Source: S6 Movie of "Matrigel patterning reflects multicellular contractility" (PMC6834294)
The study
The authors seed different cell types on a soft layer of Matrigel, a pliable extracellular matrix gel, film them for many hours by time-lapse microscopy, and combine image analysis with a computational model to study mechanical forces exerted by cells on each other and on the gel. Seeding density is one of the experimental parameters they vary.

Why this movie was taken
It is the high seeding density condition. A431 human epithelial carcinoma cells were seeded on Matrigel at 2680 cells/mm2 (the caption appears to say 100% confluence, but its text is cut off); many other recordings in the study used 1600 cells/mm2. No drug treatment is mentioned. Phase contrast, 10x objective, single panel, greyscale; there is no fluorescent marker in the image. Phase contrast images were generally collected every 10 min; the printed clock runs from 0 h to 20 h. Scale bar 100 µm.

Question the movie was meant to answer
At this high seeding density, what happens to the arrangement of the cells on the gel over about 20 h?

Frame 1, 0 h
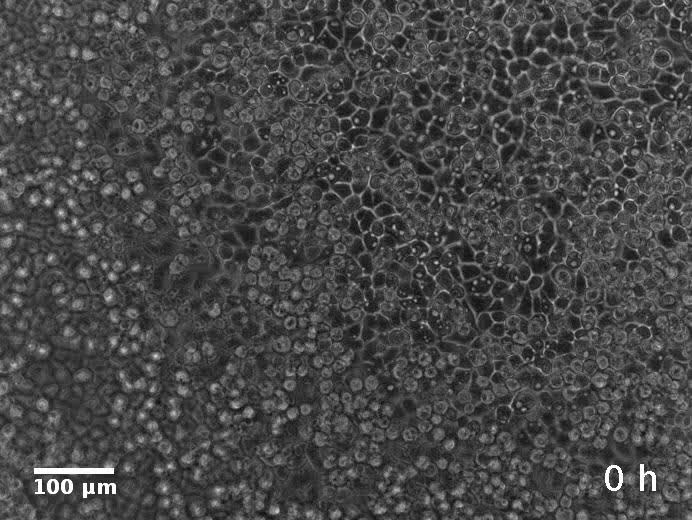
A431 cells, a human epidermoid carcinoma line, here meet a soft basement-membrane gel rich in laminin and collagen IV. In such epithelial cells, integrins grip the matrix, E-cadherin junctions couple neighbours, and actomyosin contraction loads both. Because Matrigel yields, a pulling cell can drag the gel and, through it, move cells it does not touch. Where cells are sparser, such traction can gather them into clusters or cords. At 2680 cells/mm², each cell has on average about 370 µm², so neighbours touch almost everywhere. The experiment asks whether tension then balances across a continuous sheet, or whether uneven pulling and cell-cell adhesion still open gaps and compact the cells.

At clock zero the population already covers the gel, with no clear cell-free area. Many cells have flattened into a polygonal mosaic with shared borders, so attachment and spreading began before this frame. Many others remain round, about 15 µm across, and are scattered over or between the spread cells; they probably settled late or found little free matrix to grip. Toward one side and the lower edge the cells lie out of focus, probably because the gel surface is uneven, so their spreading cannot be judged there. Forces cannot be read from one frame; later displacement must reveal them.

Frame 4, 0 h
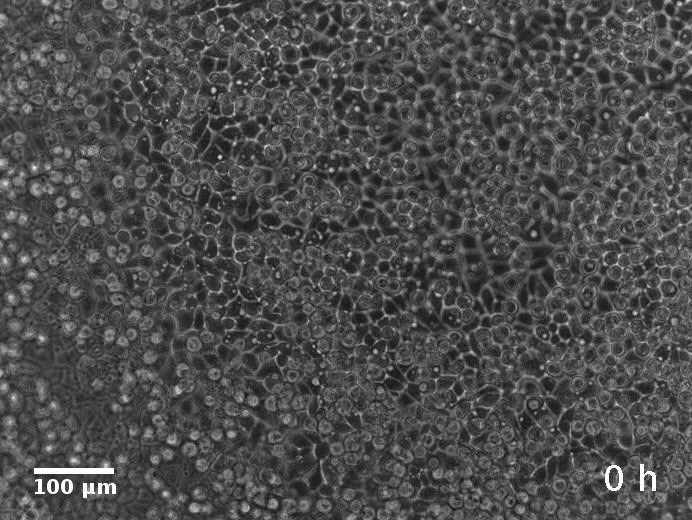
The A431 layer remains a continuous, crowded sheet while the clock still reads 0 h (about 30 min at the stated frame interval), and it moves as one block. Round cells and flattened mosaic alike shift about 16 µm toward the top of the field, with almost the same displacement everywhere. Cells pulling on one another should move unequally, so this shared shift is more likely stage drift or the whole gel settling; no fixed landmark separates these.

The flattened cells keep their shared borders, and many round cells persist over or between them, which suggests that competition for matrix still limits how many can spread. No clustering or tearing has begun.

The plane of sharp focus has also moved across the uneven layer. It now reveals a polygonal mosaic in part of the side that could not be judged before, so spread cells were probably already there. In one patch compact polygons seem to give way to broader, elongated outlines. Tension through junctions could stretch them, but focus softens there too.

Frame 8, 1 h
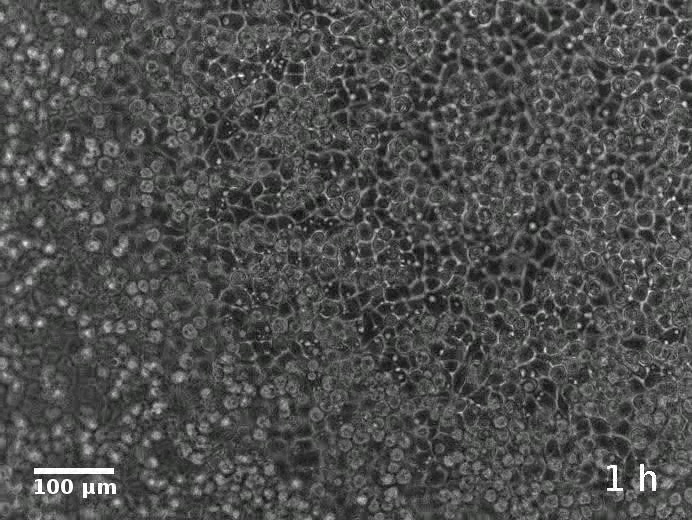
The A431 cells still hold together as one crowded sheet at 1 h, but their shared drift toward the top of the field is no longer quite uniform. Cells low in the field move about 15 to 19 µm, those near the top only about 6 to 9 µm, so this axis of the layer shortens by roughly 2%. Stage drift or a sliding gel would explain the common part; the difference is the first hint that the layer itself is contracting. Across the other axis there is little shortening.

Shared borders persist wherever the mosaic is sharp, with no tear or cluster, so neighbours close in as the layer shortens. Many round cells remain over or between the spread ones, with no clear wave of new flattening.

The patch of broad, elongated cells did not keep stretching. It shrinks to a smaller area of more compact outlines, so that stretching was transient or partly a focus effect. The mosaic fades toward the side with the blurred round cells mainly because focus changes, so this is not evidence that spread cells detached.

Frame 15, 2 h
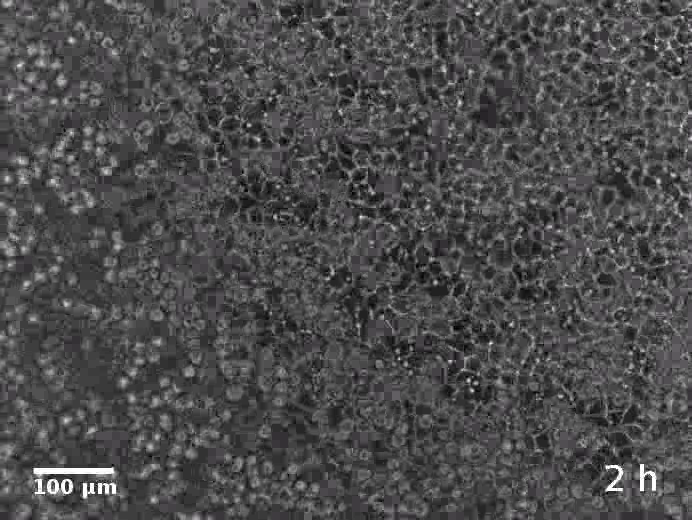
The A431 sheet is still continuous at 2 h. Its common drift toward the top continues for roughly another 10 µm and then fades, with most of it in the first part of the interval. The flattened mosaic and the round cells share this direction, so the movement of any one row cannot be read as flow within the layer. A gradient remains beneath it: cells low in the field travel about 11 to 18 µm, those near the top mostly 3 to 10 µm, again about 2% shortening. Contraction shared through junctions and the yielding gel would produce that difference, whereas a moving stage would not.

A few broad, dark patches appear within the mosaic and persist over the last frames, and flattened cells near the lower edge keep long, straight borders, consistent with tension. The patches could be stretched cells or early thinning, but heavy compression erases low-contrast detail by 2 h, so neither junction loss nor true gaps can be claimed. Many round cells persist, with no clear wave of spreading.

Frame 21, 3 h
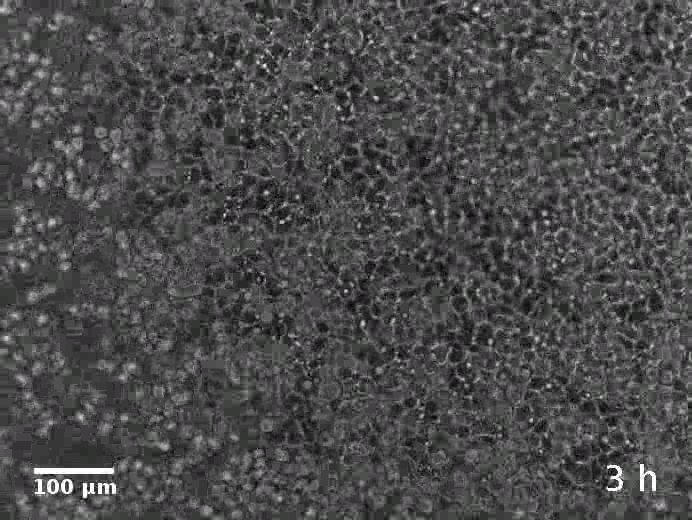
The A431 layer is beginning to draw together from its two sides by 3 h, now that the common drift has stopped. Outer cells, among them many of the round ones, move inward by about 8 to 15 µm on average while far-side cells move about 3 to 5 µm back toward them, so the field narrows by about 2%. Opposing movement is not what stage drift does; contraction carried by junctions and Matrigel is the likelier cause, with collective crawling possible. Compression is heavy here, so averages over groups are safer than single cells.

The layer does this without opening. The broad dark patches fade instead of becoming gaps: the one among the upper mosaic cells loses definition by mid-interval, and the long, straight-bordered cells near the lower edge give way later to more compact outlines. Thinning therefore looks less likely. Neighbours probably pulled or crowded in, but softer focus could also hide stretched cells.

Dark polygonal cells sharpen toward the side with the round cells as the opposite side softens, which suggests changing gel height or focus drift, not a wave of spreading. Many cells remain rounded.

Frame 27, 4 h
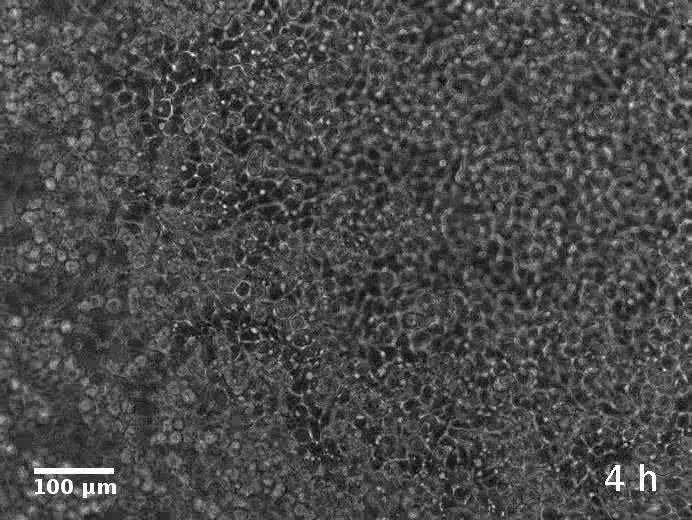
The A431 sheet keeps narrowing at 4 h while it holds together with no tear or compact cluster. Outer cells move inward by about 5 to 12 µm, cells near the middle only a few micrometres, and far-side cells about 5 to 7 µm back toward them in much of the field. This is again about 2% shortening across the layer, with little along the other axis, so contraction seems slow and continuous.

The sharp mosaic moves steadily into the side with the round cells, while polygons on the opposite side soften into bright-rimmed blobs. A sloping gel surface that sinks or deforms under load would do this, but focus drift alone would look the same.

With better focus, the round cells resolve as separate discs that mostly keep their groupings, and most have not spread. Smooth patches between them are more likely out-of-focus cells than bare gel: blurred cell outlines filled this region at the start, and in the study's sparser A431 recording true openings have sharp, bright cell margins. Near the border, some newly sharp cells are elongated along a shared line, possibly under tension, though they may have been so earlier.

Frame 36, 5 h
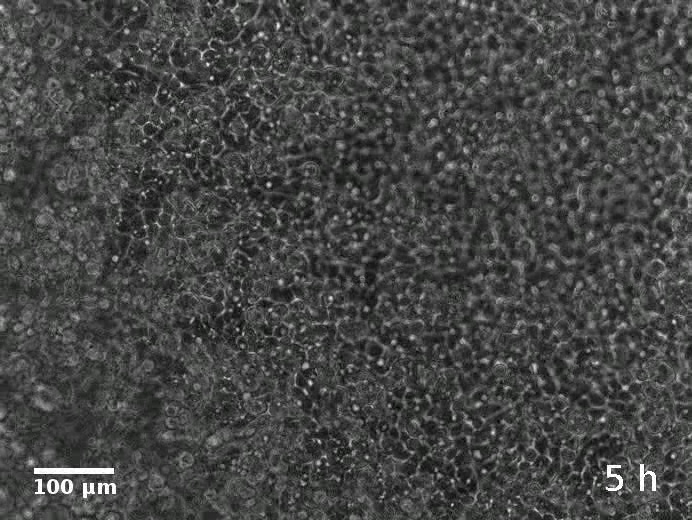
The A431 layer now shortens along both axes while staying one crowded sheet at 5 h. Outer cells at mid-height move about 15 to 20 µm inward, other outer cells mostly about 10 µm, and some far-side cells up to about 10 µm the other way. Many cells lower in the field also move up by 5 to 13 µm while those along the top hardly do. The result is about 2% shortening in each direction. On similar Matrigel, MDCK sheets deform the gel and stop doing so when myosin II or Rho-kinase is inhibited (PMC4571640), so actomyosin contraction is a reasonable guess here too, though force is not imaged.

Round cells may be joining the layer at the border of the mosaic. A tight group there loses its separate outlines and becomes a textured layer, while dark polygons with shared borders sharpen beside it. Spreading on matrix through integrins would look like this, but so would focus dropping from cells on top to flat cells already beneath, so I hold this loosely. A smooth patch nearby becomes textured, which makes lasting bare gel unlikely. The opposite side softens further, probably from focus or gel-height change.

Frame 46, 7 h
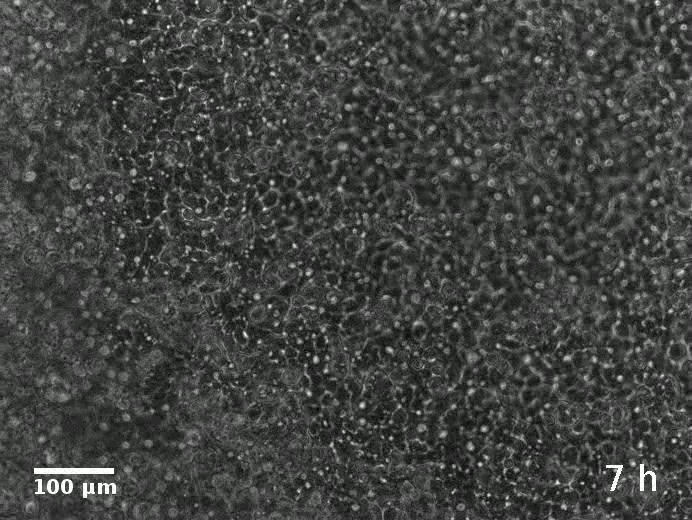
The A431 layer keeps contracting along both axes, and its outer part creeps inward most visibly. Over these two hours outer cells travel roughly 10 to 22 µm toward the sharp mosaic, including a large bean-shaped body, while most far-side cells show no matching sideways shift. Cells across the lower field, far side included, also move up by about 10 to 14 µm, whereas those along the top stay put or edge a few micrometres down. The layer therefore shortens by about 2.5% across and 3% from top to bottom. A common stage drift cannot produce such differences. Cells pulling through junctions and yielding Matrigel could, though crawling or a tilting gel surface could contribute.

The smooth patches in the outer region are shrinking in view. One side of the largest takes on the fine, dark texture of cells while its centre stays blank, as expected if out-of-focus cells lie there. Near the lower edge, crisp polygons are evident around 6 h and then blur, so focus or gel height is still changing. The sheet neither tears nor gathers into clusters.

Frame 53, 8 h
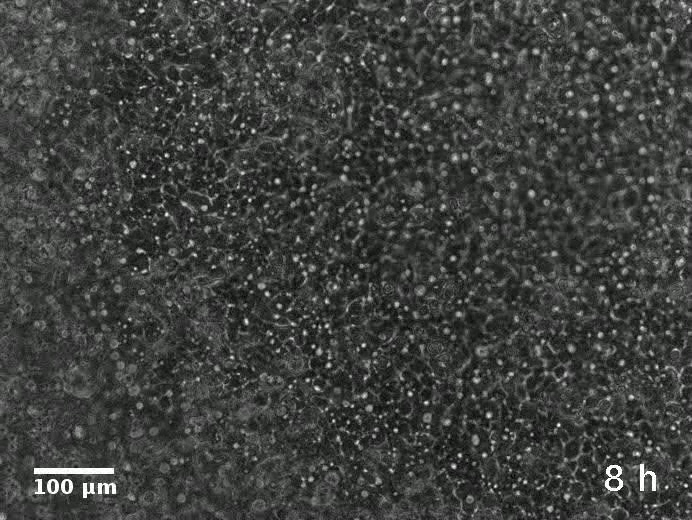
The A431 layer goes on compacting, now more strongly from top to bottom than from side to side. Cells across the lower field, far side included, rise about 10 to 15 µm while those along the top hardly move, so this axis shortens by nearly 3% in little over an hour. Outer cells also move inward by about 9 to 17 µm, and far-side cells only a few micrometres. The large body among the outer rounded cells travels about 25 µm inward, farther than the layer around it, so it may be a loosely attached clump crawling or rolling on top; its extra speed is weak evidence for gel strain. The graded movement of so many cells is better evidence for contraction through junctions and Matrigel.

Rounded cells about 15 µm across are becoming fewer, and small bright bodies stand out instead. Some round cells may have flattened into the layer or shrunk, but changing focus could also hide them.

The lower smooth patch now largely carries cell-like texture and round cells, which further weakens the bare-gel reading. Polygons toward the lower far corner sharpen and still share borders. No tear or cluster has formed.

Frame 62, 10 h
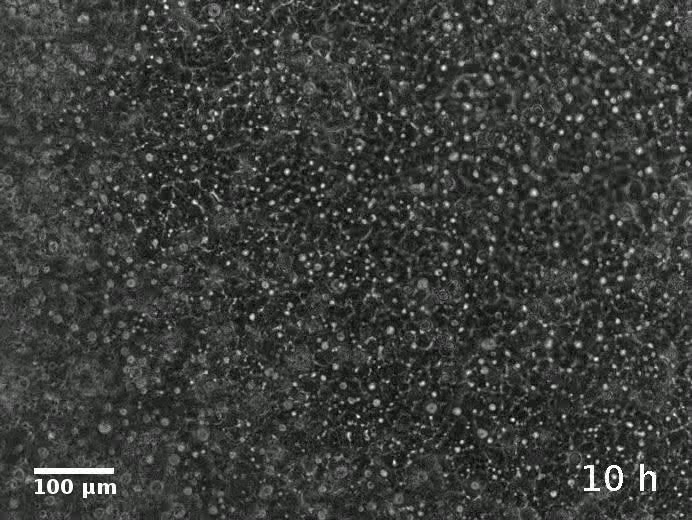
The A431 layer keeps drawing together, with outer cells moving fastest toward the mosaic. They advance about 15 to 19 µm, cells nearer the middle about 8 to 15 µm, and far-side cells mostly less than 6 µm in that direction, so the space between them narrows by about 2%. Cells in the lower field rise about 7 to 12 µm, on the far side as well, while those along the top edge slightly down, which shortens the other axis by nearly 3%. Because whole neighbourhoods share this gradient, towing through junctions and Matrigel looks likelier than individual crawling. The sideways closing slows toward the end of the interval but does not stop, so a mechanical balance has not been reached.

Smooth patches carry more cell-like texture, again without clear gaps. Mosaic borders soften as far-side bright bodies sharpen, probably a focus change, so junction loss cannot be inferred. Discs of about 15 µm are now scarce, and most bright bodies are much smaller. Their parent cells may have spread into the layer, been extruded or fragmented; viability cannot be read here. No tear or compact cluster appears.

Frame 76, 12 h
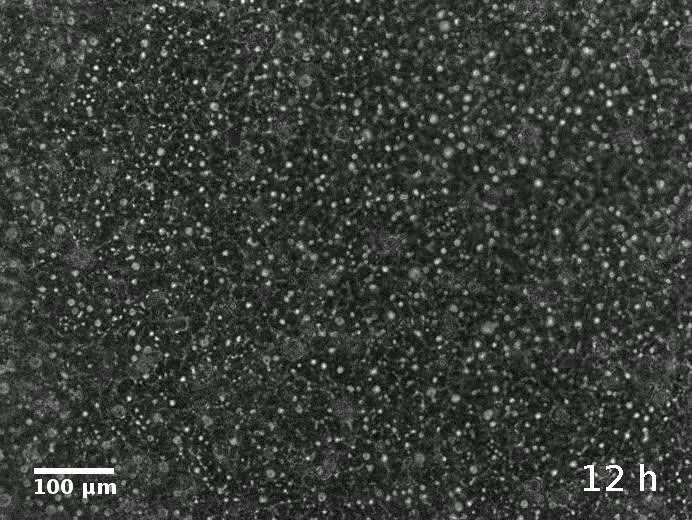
The A431 layer is still contracting, mainly from top to bottom in this interval. Cells lowest in the field move about 18 to 24 µm toward the top, on both the outer and far sides, cells at mid-height about 14 to 20 µm, and those near the top about 5 to 10 µm. Part of that shift is common to all and could be drift, but the difference between them means about 3% shortening. Outer cells also move inward by about 8 to 12 µm and a few far-side cells the other way, yet this sideways closing is only about half as fast as before. Uneven resistance from crowding or strained gel could explain the slowing, though neither is measured. Unequal, converging motion is hard to explain by stage drift; actomyosin tension passed through junctions and the soft gel probably shortens the layer, though collective crawling could contribute.

Around 11 h the focus shifts abruptly: bright bodies sharpen in the outer region, where the smooth patches no longer stand out as blank, while mosaic borders blur. The bare-gel reading weakens again, and junction loss cannot be judged. No tear or discrete cluster appears.

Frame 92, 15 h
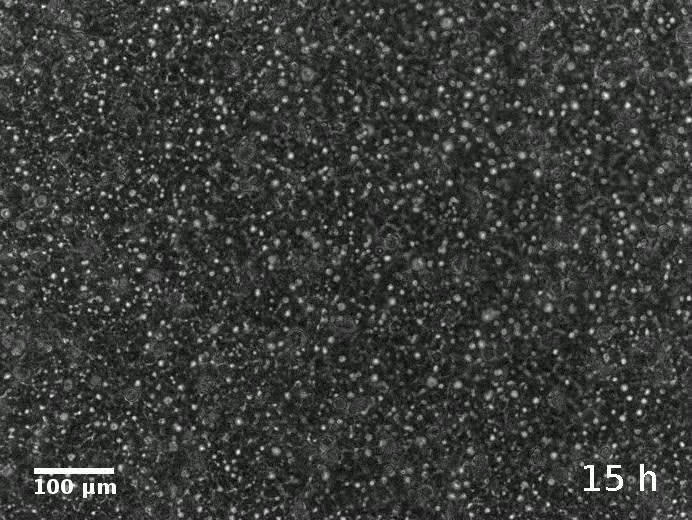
The A431 layer keeps shortening without breaking, so its contraction looks sustained. Recognisable bodies among the lower cells move about 18 to 25 µm toward the upper middle, those at mid-height roughly 12 to 16 µm, and those near the top mostly less than 10 µm. Outer cells approach by about 10 to 14 µm sideways while far-side cells edge back by up to 4 µm. A large body in the lower outer region creeps about 25 µm obliquely inward with the cells around it. Widely separated landmarks draw closer by about 2% across the field and 3.5% from top to bottom.

That slow, graded movement fits tension integrated over many cells and a yielding gel, probably from actomyosin acting through cadherins and integrins. Coordinated crawling could also produce it. The slow rate, about 1% per hour along each axis, may explain why no gaps open: crowded neighbours can close in as fast as the layer shortens.

Bright bodies remain abundant but are mostly 5 to 7 µm across, so few of the larger round cells of the first hours are recognisable. Soft focus hides most polygonal borders, so junction integrity cannot be judged. No compact cluster has formed.

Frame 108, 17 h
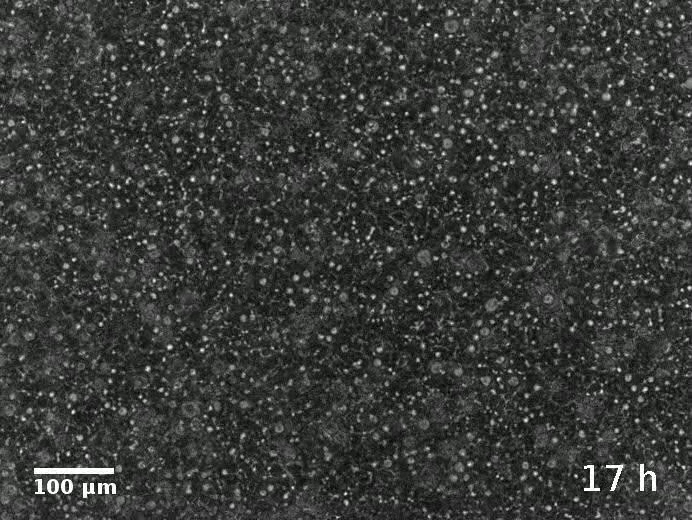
The A431 layer keeps shortening at much the same pace, about 6 to 8 µm per hour in its lower part, so tension still seems to be sustained without building up to a tear. Recognisable cells in the lower field travel roughly 14 to 25 µm toward the upper middle, those at mid-height about 7 to 18 µm with the outer ones moving most, and those near the top on the middle and far side less than 8 µm. A ring-shaped cell in the lower outer region creeps steadily and obliquely inward with its neighbours, as expected for cells towed on a slowly yielding sheet or gel.

Cells on the outer side shift about 10 to 15 µm sideways while far-side landmarks hardly do, so the layer narrows by about 2% across as it shortens by nearly 4% from top to bottom. Coordinated crawling remains possible.

The bright bodies look better outlined and coarse grainy patches emerge from about 16 h, but changing focus can explain both. I cannot claim new spreading or clustering, nor judge junctions; no clear gap opens.

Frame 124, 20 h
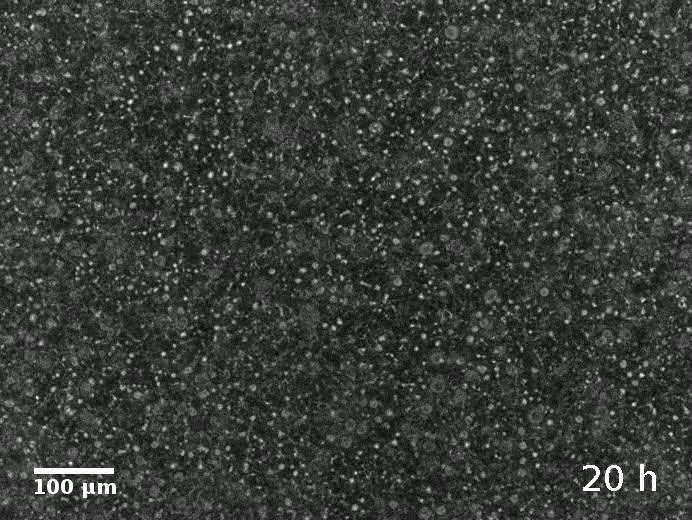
The A431 layer is now shrinking faster, toward a focus in its upper middle from all sides, the clearest sign yet of sheet-wide contraction. Cells on the outer side move about 17 to 25 µm inward and those in the lower field about 13 to 21 µm up toward that focus. Far-side cells shift about 3 to 6 µm back toward it, and cells along the top now move about 5 µm down. A round body at the focus hardly moves. Landmarks on opposite sides draw together by 4 to 5% across the field and 5 to 6% from top to bottom, so sideways shortening is about twice that of the previous interval and vertical shortening about half as much again.

One-way slumping of the gel explains this poorly. Actomyosin tension shared through junctions and Matrigel is the likelier cause, with converging crawling still possible.

By 20 h no tear, cord or discrete cluster has appeared. At this density, pulling probably compacts a continuous layer instead of breaking it up. Small bright bodies remain abundant, and their viability and the junctions beneath cannot be judged.

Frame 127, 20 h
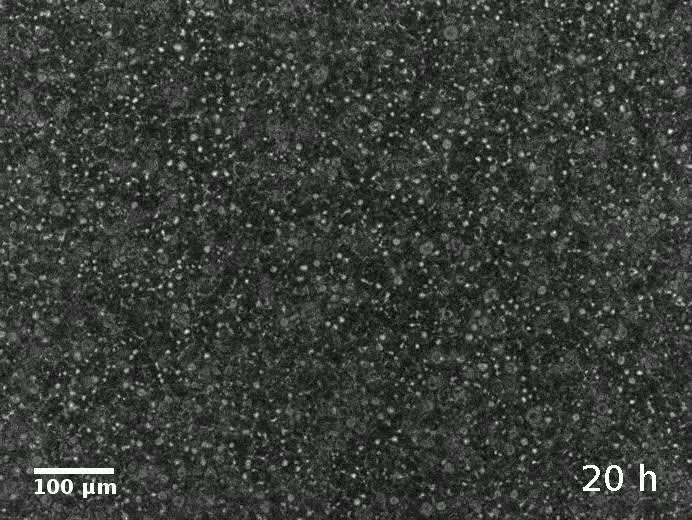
The A431 layer is still contracting at the end of the recording, so it has not reached mechanical equilibrium by 20 h. Although the clock reads 20 h throughout, about 30 min pass at the stated frame interval. In that time recognisable cells on the outer side creep steadily inward by about 4 to 6 µm, those in the lower field rise about 3 to 4 µm, and far-side cells move about 2 to 3 µm back toward them, while bodies near the upper middle barely move. Opposite landmarks draw together by about 1% along each axis, close to the pace of the preceding three hours.

Opposing motion around a nearly still centre again fits actomyosin tension transmitted through junctions and Matrigel better than stage drift, though collective crawling remains possible. No tear, cord or discrete cluster is visible. At this density the layer probably stays broadly continuous while compacting slowly, because crowded neighbours share and balance the pull. Poor focus still hides junctions and any small gaps.

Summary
A431 cells grip soft Matrigel through integrins and couple to neighbours through cadherin junctions, so actomyosin contraction can move both cells and gel; none of these molecules is imaged here. At 0 h flattened cells already form a crowded polygonal mosaic, with many round cells over or between them. During the first two hours the whole field shifts by almost 40 µm in one direction, mostly as a block, so stage drift or settling gel is likely. Beneath that shift the layer starts to shorten by 1 to 2 h, and from about 2 h cells on opposite sides visibly converge. Shortening then continues at roughly 1 to 2% per hour, with a slower sideways phase near 10 to 12 h and a faster phase from 17 to 20 h, when all sides converge on a nearly still focus in the upper middle. From 4 to 20 h it adds up to roughly 18% across the field and 24% from top to bottom. It continues in the last frames. Shared contraction is the likeliest cause, though collective crawling remains possible. No tear, cord or discrete cluster appears.

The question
At this density the cells stay arranged as one crowded layer that slowly compacts, without gathering into separate clusters or cords. The 0 h frame shows the connected mosaic, the 7 h frame still shows borders across much of the layer, and the 15 h and 20 h frames show cells over the whole field without large gaps. The compaction shows only when cells are followed between frames. In the study's companion A431 recording at 1600 cells/mm², sharp-edged openings are present from the start and widen within hours until cells occupy cords and nodes. Contraction thus appears at both densities, but cords form only in the sparser one. Soft focus and compression hide late junctions and small gaps here, and one field cannot show the layer's edge. That density prevents opening by balancing pulls is therefore my inference.

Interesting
First, the layer loses probably about a third or more of its length-by-width area between landmarks without opening, so cells must be entering the field from beyond it or thickening. In the companion wound recording, a hole punctured in an A431 layer widens over hours, as a tense sheet would. In another, openings stay smaller with blebbistatin or Y-27632, and MDCK cells on Matrigel stop deforming it with these inhibitors (PMC4571640). I am confident of the motion, moderately so of contraction as its cause. Beads in the gel of a dense layer, with blebbistatin, would test it.

Second, round cells about 15 µm across are abundant at 0 h but become scarce between about 7 and 12 h, when small bright bodies of roughly 5 to 7 µm dominate. The round cells may have flattened into the layer, been extruded or died; the small bodies could be fragments or cell parts above the sheet. Confidence is low because focus alters apparent size. Viability and caspase dyes with confocal stacks would distinguish these.

Third, sharp focus crosses the layer progressively over the first 7 h. The gel may sink or tilt under cell load, but focus drift or passive settling is equally plausible. Autofocused z-stacks of beads, with and without cells, would decide.

